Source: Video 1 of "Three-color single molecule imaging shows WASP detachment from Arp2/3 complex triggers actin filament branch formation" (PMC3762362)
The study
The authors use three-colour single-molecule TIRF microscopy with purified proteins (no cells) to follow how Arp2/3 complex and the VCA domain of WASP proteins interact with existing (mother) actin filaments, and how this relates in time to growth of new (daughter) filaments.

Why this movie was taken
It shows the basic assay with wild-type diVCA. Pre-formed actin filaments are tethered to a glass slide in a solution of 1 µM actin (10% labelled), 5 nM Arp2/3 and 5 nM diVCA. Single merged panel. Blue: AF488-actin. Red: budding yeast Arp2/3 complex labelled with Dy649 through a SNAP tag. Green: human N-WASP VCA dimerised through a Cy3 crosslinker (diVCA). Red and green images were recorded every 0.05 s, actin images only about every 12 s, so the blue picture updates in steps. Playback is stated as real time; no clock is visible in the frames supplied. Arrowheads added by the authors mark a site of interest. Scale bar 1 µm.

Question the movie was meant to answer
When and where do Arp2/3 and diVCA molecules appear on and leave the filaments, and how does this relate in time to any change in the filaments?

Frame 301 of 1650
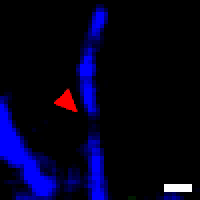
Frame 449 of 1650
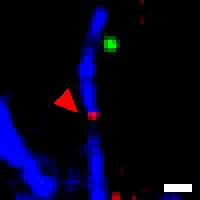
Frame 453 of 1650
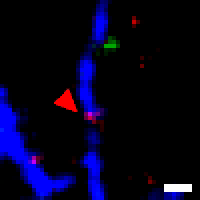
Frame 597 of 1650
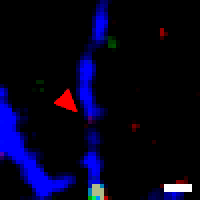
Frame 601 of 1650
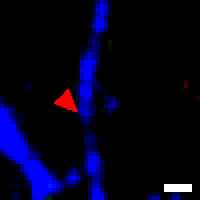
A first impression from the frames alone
Arp2/3 and diVCA arrive together, diVCA leaves at once, and the daughter becomes visible only afterwards. Seen in frames: both signals appear in the same image (frame 253). diVCA is gone in the next image, 0.15 s later, while Arp2/3 stays. Actin at frame 301 shows no daughter, a stub appears at 453 and a stronger branch at 753, with Arp2/3 at the base. Other joint landings mostly lose both signals together (frames 160, 172, 217, 268). Inference: a preformed assembly delivers Arp2/3, and diVCA release precedes visible daughter growth and may be needed for it. One event cannot show that it is needed.

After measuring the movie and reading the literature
Activator leaves before the actin branch appears
In the one branch this movie follows, a branching protein and its activator land together on an actin filament, the activator disappears within a fraction of a second, and a branch later becomes visible where the branching protein stayed; this is the event the source paper itself plots.

When Arp2/3 complex starts a branch it is first switched on by the VCA part of a WASP protein. The question is whether that activator is still present when the new filament begins to grow. What this movie cannot test comes first: it follows one branch, with one activator and one laser setting, so it cannot show that release is needed. Nor can it order release and initiation. My growth extrapolation puts initiation at about the moment of arrival, with roughly 10 s of uncertainty either way.

What is seen, in 1 of 1 branch, matches the first reader. The site is empty in both colours until frame 250. At 253 both appear (red 148, green 129); in the next kept image green is zero and red remains, persisting to about 1576. No daughter is visible at 301, a stub appears at 451, and a clear branch follows with Arp2/3 at its base. The 301 image is only about 4-5 s after arrival, when a daughter would be too short to see.

Failed landings differ. Away from the site, 59 of 62 joint landings lost both colours by the next kept image; 2 kept both and 1 kept red only. Other thresholds gave 69 of 74 and 46 of 50, and the thin filament region alone 24 of 25. Joint landings exceed chance, 116 against about 10. Joint loss, and a green spot that stayed for hundreds of frames, make bleaching unlikely but do not replace a laser series. Green visits to the finished junction are about as frequent as elsewhere on the filament.

The kept interval is probably 0.2 s, not 0.15 s, because 200 raw frames per cycle became 150 in the file (inference).

The paper supplies the rest. This is its Video 1, plotted in Figure 2B-C with release at 0.2 s. It reports 83% simultaneous arrival, 97.3% of 758 nascent branches leaving as a unit, and 41 wild-type branches initiating at or after release. Release rate tracks branching rate across four constructs. Weaknesses remain: initiation times are imprecise, two mutant events run the other way, and many complexes that release diVCA never branch.

The nearest papers opened are this one, its cortactin companion and a 2023 paper citing it. The observation stands; the mechanism is the authors' inference from their larger data. Nothing new is left.

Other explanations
1. Cy3 bleaching instead of release: about 4% for this event. Direct test (laser-power series) cannot be run here. Against: 59 of 62 other joint landings lost both dyes together, and one green spot lasted hundreds of frames under the same light (that it is a single Cy3-diVCA is not established). In the tethered-Arp2/3 assay the paper measured bleaching at 0.018 per s per mW, a different mode of operation.

2. Chance overlap of separate molecules: about 3%. 116 overlaps seen, about 10 expected.

3. Growth began before or during release but was too short to see: about 15% from this movie. The 301 image is about 4-5 s after arrival, when a daughter growing at about 0.034 um/s would be below resolution. The paper's 41 events argue against it, imprecisely.

4. Release is an early step but not the trigger: about 20%. Four constructs are a small correlation.

5. Specific diVCA rebinding to the finished junction: not supported. 19 onsets at the site and 8-18 at five other points on the same filament.

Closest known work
PMC3762362 (opened): the source paper; same event, same order, same inference. Nothing is left as new. 
PMC3762189 (opened, passages): companion eLife 2013 paper; same conclusion that VCA release limits nucleation, with cortactin displacing GST-VCA; it follows labelled cortactin, not VCA. 
PMC10152144 (opened, passages): 2023 paper citing Smith et al. 2013 for VCA detachment allowing branch elongation; its own result is that VCA also destabilises existing branches. 
PMC6057921 (abstract in search only): Abp1 stays at junctions, a different activator class.

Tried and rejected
Specific diVCA rebinding at the junction: rate matches other points on the filament. Loss of red near 1577 as Arp2/3 leaving: cannot tell, since the last actin image is at 1501; bleaching is simpler. Chance overlap: rejected by time-shift control. The 301 image as proof that growth had not begun: rejected, resolution-limited. Dependence on spot threshold: checked at three values; joint loss is 46 of 50 to 69 of 74, exceptions persist and change identity between thresholds, so individual exceptions are not interpreted. Extrapolating growth to order the two steps: failed, interval too wide.

